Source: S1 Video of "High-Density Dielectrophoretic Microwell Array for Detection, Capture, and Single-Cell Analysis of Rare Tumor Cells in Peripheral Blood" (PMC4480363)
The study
The authors build a chamber whose floor is a film patterned with microwells, an electrode exposed at the bottom of each well and a second electrode above. AC voltage between the electrodes makes a non-uniform electric field, which can exert a dielectrophoretic force on cells. They test the device with cancer cell lines and human blood cells.

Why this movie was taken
To observe cells on the array before and during the field. Separately prepared white blood cells and SK-BR-3 cells (human breast cancer line; the larger cells) were mixed, introduced and left to settle before filming. The view is transmitted light, single panel, with no fluorescent marker described. The regular rings are the microwells, 30 µm in diameter and 50 µm centre to centre. The usual light-shielding chromium film was omitted so cells can be seen. Continuous AC voltage starts at 5 s of video time; its settings for this movie are not stated. No clock or scale bar; about 44 s of playback assuming 30 frames per second.

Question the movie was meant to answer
Do cell positions change when the voltage is applied, and if so how, how soon, and does it differ between larger and smaller cells?

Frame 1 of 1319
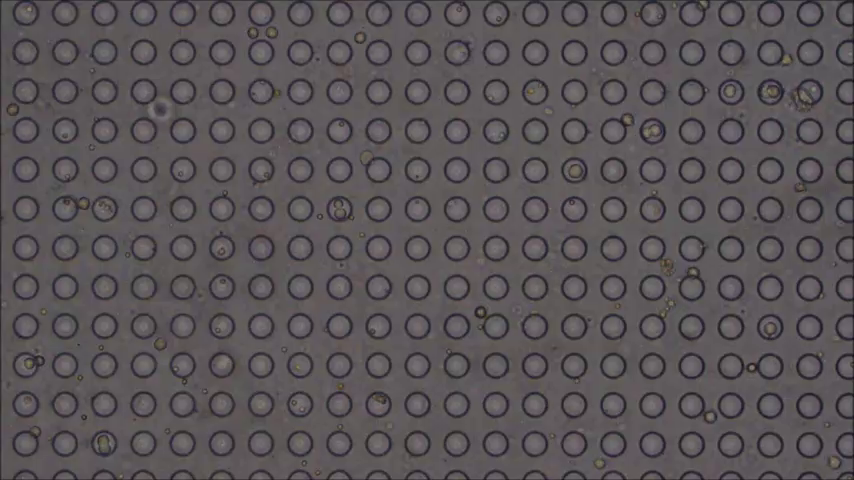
Two kinds of suspended cell share this chamber: SK-BR-3 breast cancer cells and smaller white blood cells, both rounded because neither is spread on a surface. Each is a conductive cytoplasm wrapped in a thin, insulating membrane. In an AC field charge builds up at that boundary, and where the field is uneven the polarised cell feels a net force. A cell more polarisable than its medium is drawn toward strong field, probably near the well openings and their electrodes; a less polarisable one is pushed away. The sign depends on frequency, medium conductivity and membrane capacitance. Because force scales with cell volume and drag with radius, larger cells should move faster if other properties match. The experiment tests whether this passive force overcomes settling and any adhesion.

The voltage is still off, and gravity has left the cells scattered. Roughly 40 of about 250 wells already hold at least one body, mostly small; one holds a cell of about 16 µm, probably SK-BR-3 (mean 18.0 ± 3.7 µm in other work, PMC8224973), and three clearly hold touching pairs. Many other cells, large and small, rest on the film between wells or against rims, and most wells look empty. The bodies of about 5–7 µm are probably white cells, though the smallest could be residual red cells or debris; without a marker, size alone cannot settle identity.

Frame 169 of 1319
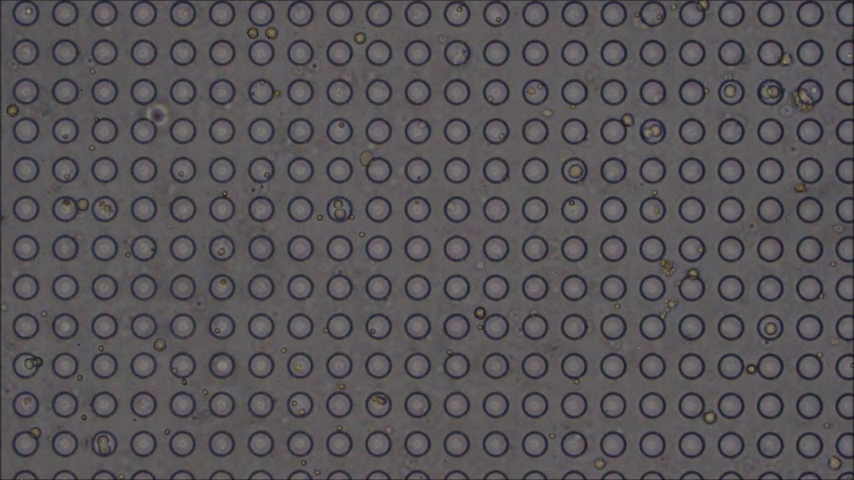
The settled cells stay where gravity left them, giving the no-field baseline. By the frame count, voltage has been on for only about 0.6 s, and neither large nor small cells show a clear shift. The probable SK-BR-3 cell is still inside its well, the touching pairs are still together, and cells on the film and against rims have not moved.

This stillness does not require adhesion: cells this size diffuse only about a micrometre in five seconds. A blurred body, probably floating above the floor, and some faint specks drift slowly, the body by roughly 6 µm. That drift began before the voltage, so it reflects weak residual flow rather than dielectrophoresis.

Membrane charging takes microseconds or less, so the cells should already be polarised if the field is on. Any response in this first half-second is too small to see, perhaps because the force is weak where they sit or friction or adhesion holds them. It is too early to compare sizes.

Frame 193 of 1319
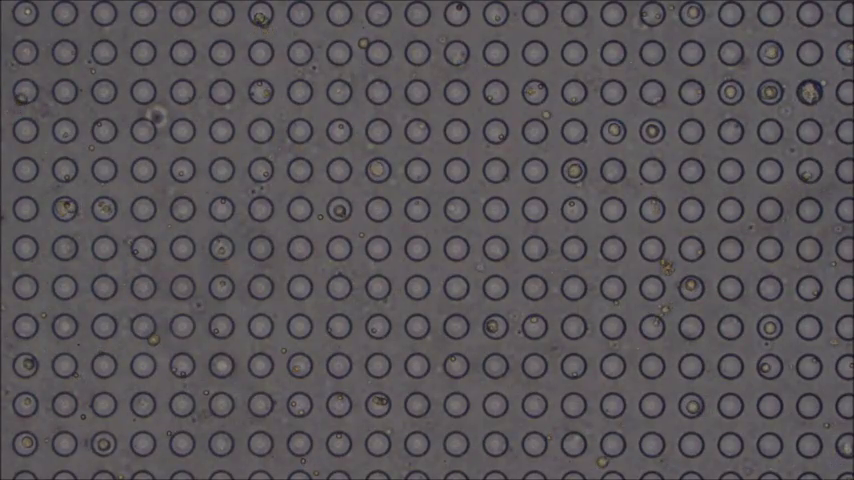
The field now pulls cells of both sizes into the wells, as expected if they are more polarisable than their medium and positive dielectrophoresis draws them to the strong field there. Motion first shows between frames 172 and 175, nearly everywhere at once, so the field probably came on only then; the preceding stillness was likely still baseline rather than friction or weak force.

Of 17 probable SK-BR-3 cells I could follow from the film or rims, 14 are already inside a well, some after about 20 µm in roughly 0.6 s. The other three started nearest the midpoint between wells and creep, probably because opposing pulls nearly cancel there. Touching pairs inside wells collapse into one round outline, probably stacking along the vertical field as their induced dipoles attract.

About half of the small bodies (19 of 38) have also entered, nearly all from within about 8 µm of a rim, and some crossed it in a tenth of a second. Those farther out have barely moved. Starting distance therefore matters as much as size, as a force that steepens toward the rim would produce. From the same 9–12 µm, though, large cells enter within 0.3–0.6 s while small ones are still outside, as radius-squared scaling predicts; membrane properties could contribute. The many directions of motion argue against bulk flow.

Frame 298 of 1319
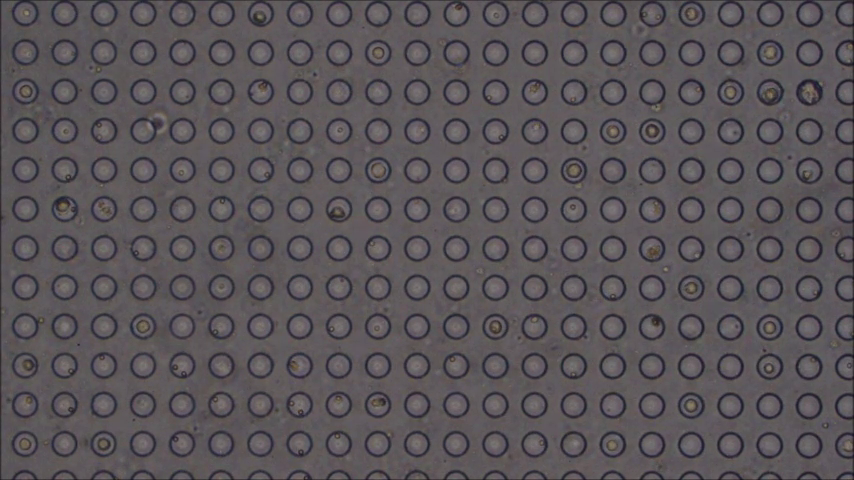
The same attraction now empties the film between wells. The large cells that were creeping near midpoints, where pulls nearly cancel, broke toward one neighbour and were inside its well by about frame 205. This supports an unstable balance point there: a small displacement lets one pull win. A ragged clump, probably several cells, crosses its rim more slowly, between frames 228 and 245. After that the large cells hold their places, as a continuous trap should make them.

The small bodies that had barely moved were mostly far away rather than inert: 16 of the 19 still outside, probably white cells, have since travelled about 10–20 µm into the nearest well. They creep first and then cross the rim abruptly, and the farther they start the later they arrive, which is the signature of a pull that weakens steeply with distance. From 9–12 µm out they needed mostly 1–4 s, against about half a second for large cells, so size matters too. Many small cells stop just inside the rim, perhaps at a field maximum, while most single large cells sit centrally.

A few pale bodies stay on the film, including one left beside the clump's well. They may be membrane-damaged cells or debris with little polarisability contrast, may be stuck, or may simply be slow.

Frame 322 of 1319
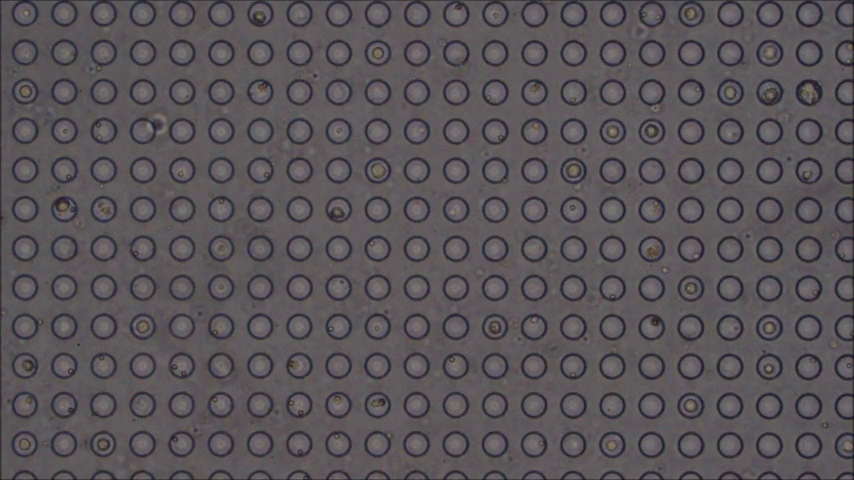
The rapid phase is over and only slow approach remains. Probable SK-BR-3 cells stay near their well centres, the clump stays in its well, and I see no rim crossing in these 0.8 s.

The small cells just inside the rims hold still rather than creeping inward. This supports the rim as a resting place, probably a local field maximum at the film edge, though contact with the wall or adhesion could hold them too.

Several small bodies left on the film are not stuck: they edge toward their nearest wells by roughly 1–2 µm or less, including the pale one beside the clump's well. Each heads for its own well and in a different direction, so drift does not explain it. Bodies 6–14 µm from a rim should feel only a weak pull, and a creep near 1 µm/s fits that better than loss of polarisability.

Stillness of the captured cells does not measure trapping strength, because settled cells in a well with little flow might remain there without a field.

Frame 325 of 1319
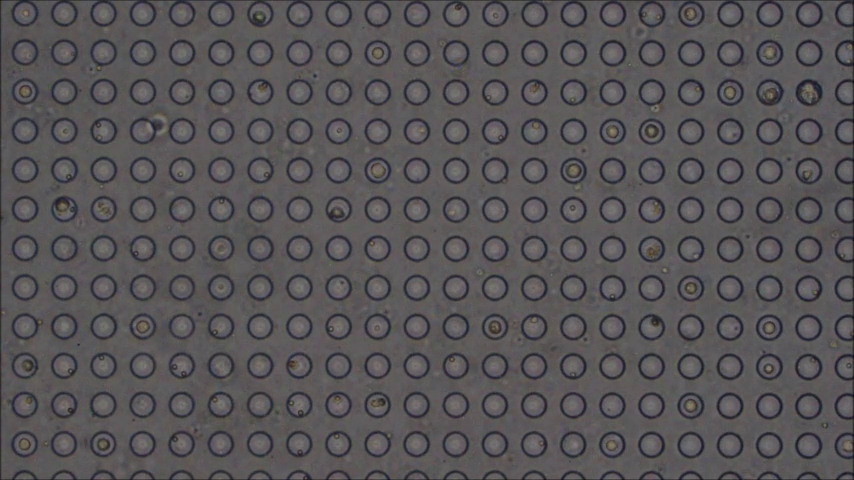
The cells stay in the same arrangement, with no clear movement in this 0.1 s. Probable SK-BR-3 cells remain in their wells, the small cells keep their places just inside the rims, and no body on the film crosses a rim.

The interval is informative only for fast motion. A large cell moving at its earlier capture speed of roughly 35 µm/s would have shifted about 3–4 µm, which would show, so none is being captured or escaping at that pace. Small cells near a rim earlier crossed it within about a tenth of a second, so a crossing by one of them should also have shown. The slow creep of the outlying bodies, near 1 µm/s, would give only about 0.1 µm, too little to see here. This stillness therefore says nothing about whether they are still approaching, or how firmly the captured cells are held.

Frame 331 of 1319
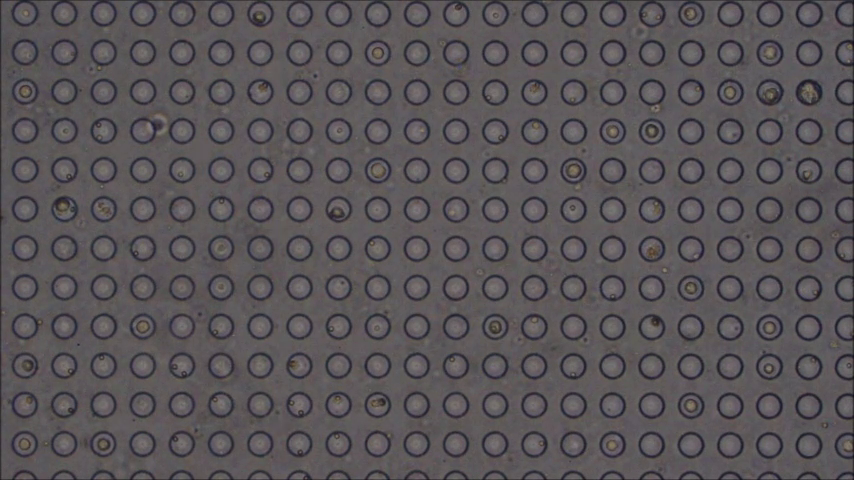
The cells stay in their captured arrangement, with no rim crossing in these 0.2 s. Probable SK-BR-3 cells remain near their well centres, the clump stays in its well, and small cells keep their places just inside the rims.

A large cell at its earlier capture speed would have moved about 7 µm, so none is being captured or escaping at that pace. Outlying small bodies creep too slowly to show in this interval alone. Taken over the time since frame 298, about 1.1 s, several have closed on their own wells by roughly 0.6–2 µm, while small cells already at rims have not shifted. The field is therefore still acting on the bodies left on the film, including the pale one beside the clump's well. Only the rapid phase has ended, because nearly everything close to a rim has already been taken. Some other bodies on the film could still be stuck or weakly polarisable.

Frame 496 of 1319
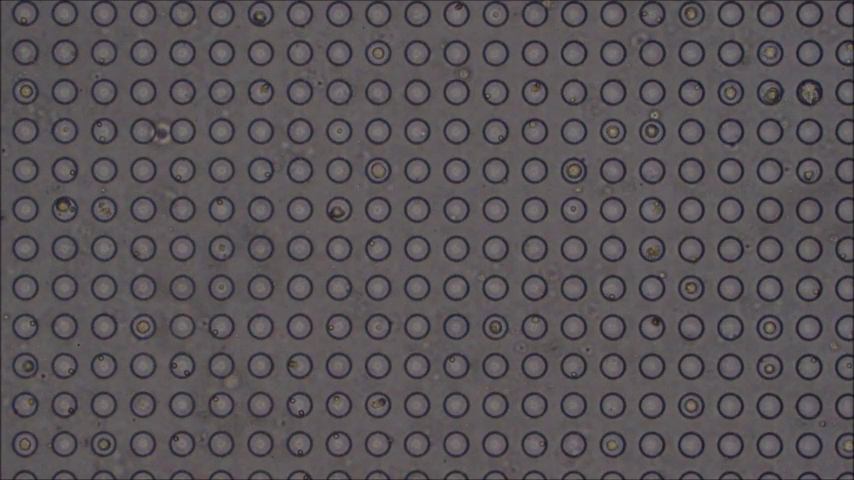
The field is still capturing the occasional small cell, while the large cells simply stay trapped. Two small bodies, probably white cells, finish a slow approach. One lay about 6–8 µm outside a rim, crept inward, then crossed between about frames 349 and 373. The other, at a different well, closed from about 6 to 3 µm and was inside by about frame 406. Both have stayed since. Creep followed by a quick crossing fits a field that steepens toward the rim, though release from weak adhesion is possible. The pale body left beside the clump's well also creeps on, about 6 µm closer to a well across the film, so it too is being drawn in.

A small cell that had been sitting at the centre of a well moved about 8 µm out to its edge between frames 337 and 361. That is strong support for the rim as the preferred place for small cells, since it did not merely get stopped there on entry.

Probable SK-BR-3 cells and the clump keep their wells. Blurred bodies, probably above the floor, drift about 10–20 µm over the same 5.5 s, so residual flow persists, although the wells may shelter their cells from it.

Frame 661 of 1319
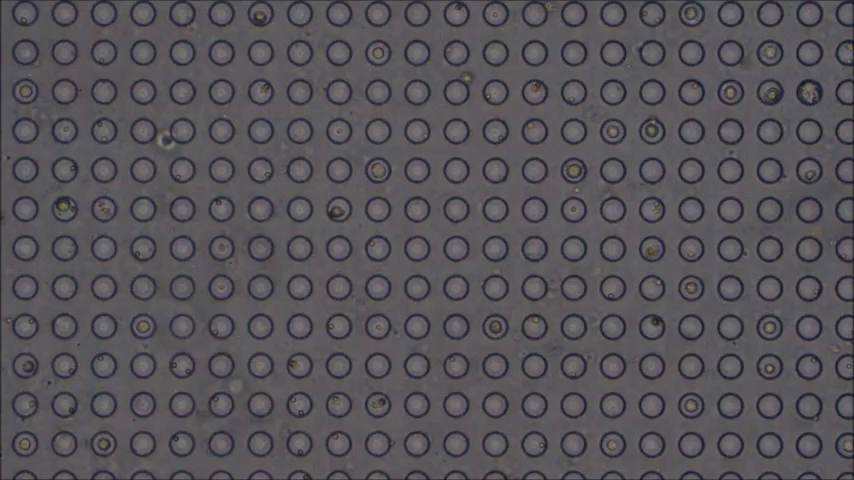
The field now captures the pale small body that had been left beside the clump's well. It lay about 6 µm outside the neighbouring well, crept to the rim and paused there from about frame 541 to 580, then was inside by frame 634. It was therefore slow, not inert. In a nearby well a small cell captured earlier had slipped back against the rim, and it comes a few micrometres inward again by about frame 600, so small cells can shift along this edge. A third small body reaches the rim of the well holding a stacked pair of probable SK-BR-3 cells and still overlaps that rim.

The captured body and the one nearing the pair move toward different wells, whereas the blurred bodies share one drift of about 10 µm, so flow does not explain the captures. Creep, a pause and then a crossing fits a force that steepens toward the rim, with adhesion or a near-balance of forces at the edge.

A larger body that began as a blur above the floor sharpens during this interval, so it is probably a cell still sinking. Probable SK-BR-3 cells already in wells and the clump stay held, and other bodies remain on the film.

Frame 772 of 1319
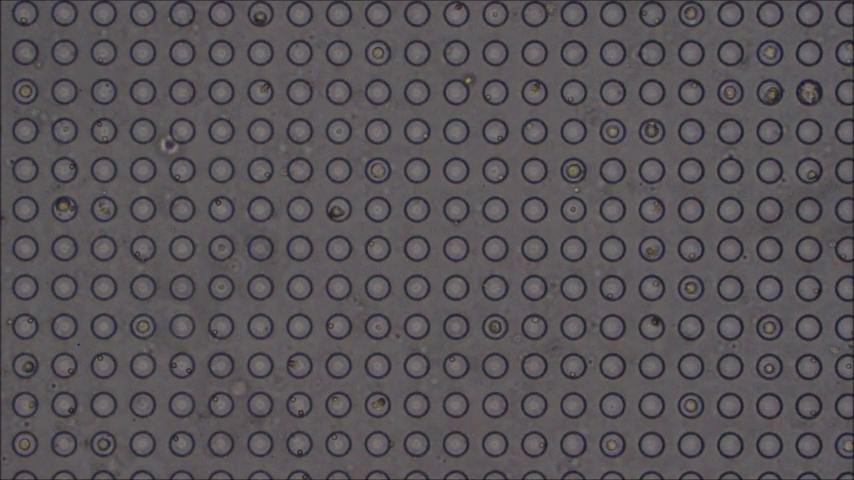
The field draws in more small cells, while the large cells remain trapped. One small body, probably a white cell, lay against the outer edge of an otherwise empty-looking well. It crossed the rim between about frames 679 and 694, moving roughly 5–7 µm, and has stayed just inside since. A second, which had lain against the outside of another rim, appears just inside its well by about frames 736–754. A third, which had overlapped the rim of the well holding a stacked pair, slides onto the pair by about frame 772, so an occupied well still attracts. The short crossings followed by a stop match the earlier late captures and again suggest a force that is strongest close to the rim.

Blurred bodies keep drifting about 5–8 µm over these 3.7 s, and a few specks near the rims shift about 4 µm roughly along with them. The first captured cell moved against this drift, which strengthens the case for a field force rather than flow. The drifting specks are not drawn in, probably because they float above the strong-field zone or are too small or weakly polarisable.

Probable SK-BR-3 cells and the clump keep their wells, so no release is evident.

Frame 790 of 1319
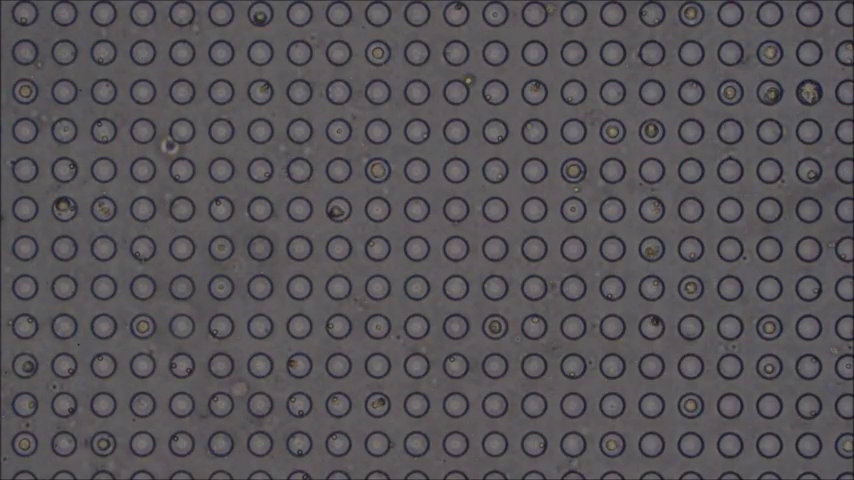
The cells stay in their trapped arrangement, with no clear capture or release in these 0.6 s. Probable SK-BR-3 cells and the clump keep their wells, small cells hold just inside the rims, and the bodies left on the film have not visibly moved.

The last late capture crossed its rim in about this time, covering 5–7 µm, so a similar crossing should have shown. Slow creep toward a rim would not, so some of the remaining bodies could still be approaching. Late captures have been seconds apart, and one quiet half-second does not mean they have ended.

Blurred bodies, probably above the floor, shift only about 1–2 µm, in line with their earlier slow drift. The trapped cells do not share that shift, which fits continued holding by the field, though shelter within the wells or contact with the floor could also keep them in place.

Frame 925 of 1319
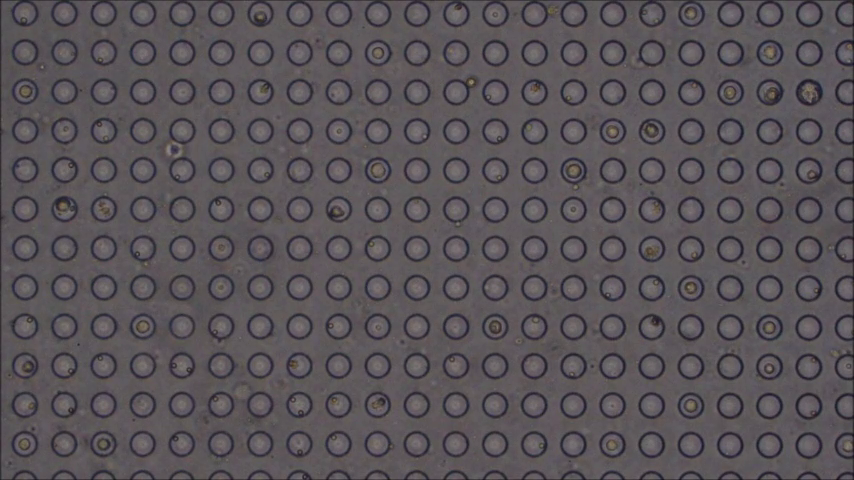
The field keeps its hold on the cells already captured, and collection of small cells has slowed to a trickle. Probable SK-BR-3 cells and the clump keep their wells through these 4.5 s, and I see no release. One small body, outside a well already holding a small cell, closes the last few micrometres and by about frame 904 lies against that rim, darkened and overlapping it, but not yet inside.

Other things cross rims without being captured. A dark, blurred speck moves over one rim and keeps going across the well at a steady, slow pace. It neither speeds up nor stops at the edge, so it is probably floating above and carried by the residual flow.

A cell of about 15 µm, as large as the probable SK-BR-3 cells, hangs over the film and shifts about 4–5 µm, roughly along the drift that carries a blurred floating body about 7 µm. Its outline, at first blurred, has been sharpening, so it is probably sinking. Its centre stays about 10 µm from a rim, a distance from which settled large cells were captured in about half a second. Height above the strong field is the likeliest reason it is not, though weak polarisability is possible.

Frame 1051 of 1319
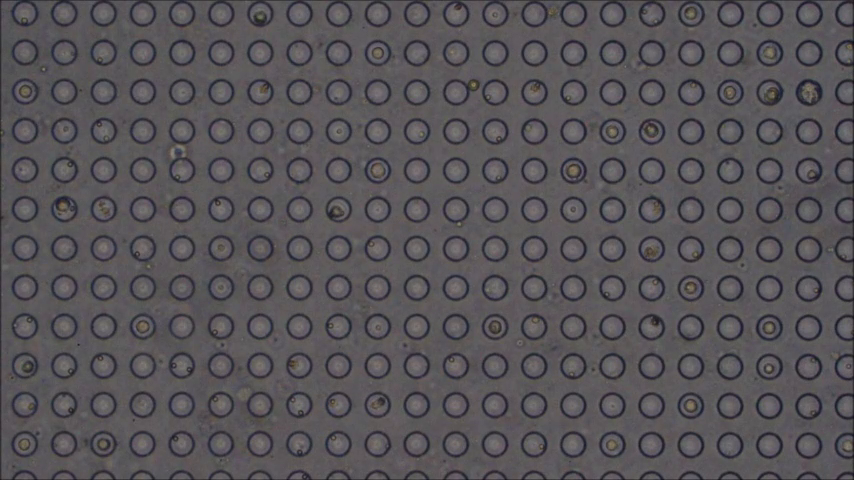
The field is still collecting small cells, including into wells that are already occupied. Next to a well holding a probable SK-BR-3 cell, a small body, probably a white cell, lay about 6 µm outside the rim. It crept inward by about 2–3 µm until around frame 988, then was gone from the film by frame 1009; it probably joined the large cell or lies hidden against the rim. A second body, which had lain on the rim of a well holding one small cell, is inside by about frame 1051. A third, resting outside another rim for several seconds, straddles it from about frame 970 and reaches its inner edge by about frame 1051. The first repeats the slow-then-fast approach; the other two linger on the rim, so crossing there can be slow. Occupancy clearly does not block attraction. A cell already in the well perturbs the local field, so dipole attraction may add to the pull, although the rim gradient alone could suffice.

The large cell hanging over the film shifts about 4–5 µm, much as a floating body does (about 5 µm), and its dark outline becomes crisper, as a cell nearing the floor should look. It still makes no separate approach to a well. Probable SK-BR-3 cells in wells and the clump stay trapped, with no release evident over these 4.2 s.

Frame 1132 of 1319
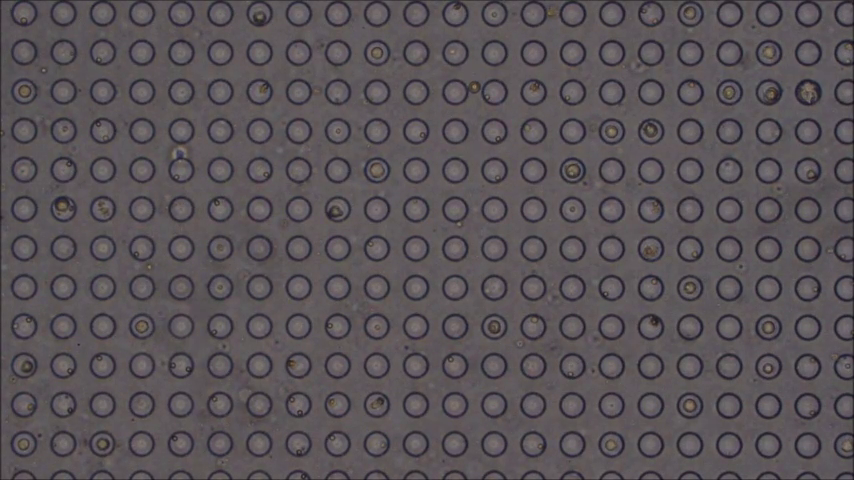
The cells stay in their trapped arrangement, and the only change at a rim is the end of one slow entry. A small body that had been straddling its rim is clearly inside by about frame 1072 and stays there. In another well, a small cell that had come a little inward moves back against the edge, again favouring the rim as a resting place. Probable SK-BR-3 cells remain near their well centres and the ragged clump keeps its well. I see no new approach from the film, so the supply of small cells close enough to be drawn in quickly is probably running low.

The large cell over the film shifts about 3 µm with the residual drift, which brings it to about 10–11 µm from two wells at once. Opposing pulls would nearly cancel there, so its slowness may now reflect balance as well as height. Another small body midway between wells does not move measurably; it may also be balanced, or be stuck or weakly polarisable. Trapped cells do not share the drift, which fits continued holding, but shelter inside the wells could also protect them.

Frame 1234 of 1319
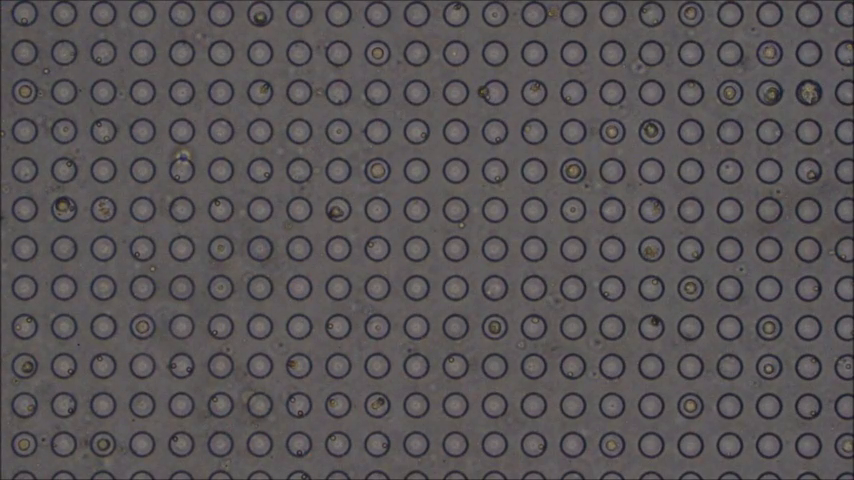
A late-settling cell comes within the field's reach, and a well begins to capture it. This is the large cell, about 15 µm and probably SK-BR-3, that had drifted over the film while its outline sharpened. It first continues slowly, by roughly 4 µm up to about frame 1200, which carries it off the midpoint between two wells. It then speeds up, covering a further 6–7 µm in about 1.1 s, and now overlaps the rim of the next well downstream. Loose bodies near the floor, and a pale floating one, shift only about 3–6 µm in that direction over the full 3.4 s, so drift alone does not explain the final approach. The acceleration fits a dielectrophoretic pull that steepens near the rim.

Weak polarisability therefore seems unlikely to be why it waited. It probably spent most of the time too high to feel much force, then briefly near the balance point between two wells. Sinking and drift delivered it; the field finished the job.

Probable SK-BR-3 cells in wells, the clump and earlier small captures hold their places. The small body midway between wells elsewhere still does not move measurably.

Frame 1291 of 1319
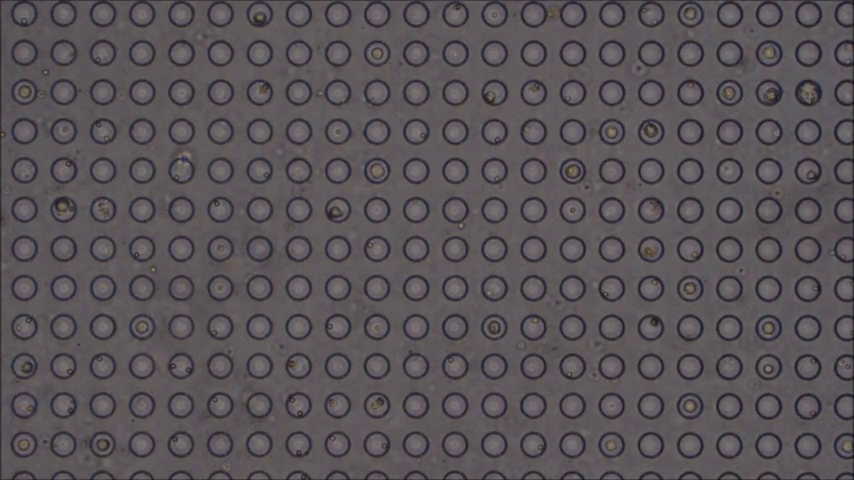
The field completes the capture of the late-settling large cell, while the rest of the array stays trapped. This is the same cell, about 15 µm and probably SK-BR-3, that had just accelerated to the rim. Its centre crossed the rim by about frame 1243, and it travelled roughly 10 µm inward in about half a second. Between about frames 1255 and 1270 it shifted a few micrometres further and came to rest against the small cell already lodged just inside that rim.

Its slow approach and then fast crossing repeat what settled large cells did at the start, so it responds like them once near the floor. It stays off-centre beside the small cell, unlike most single large cells. Attraction between the two induced dipoles, or simple contact, may hold it there. An occupied well has again accepted another cell, this time bringing a large and a small cell together.

Other probable SK-BR-3 cells, the clump and earlier small captures stay in place. Loose bodies near the floor shift only about 1–2 µm, too little to explain the crossing by flow, and the small body midway between wells still does not move measurably.

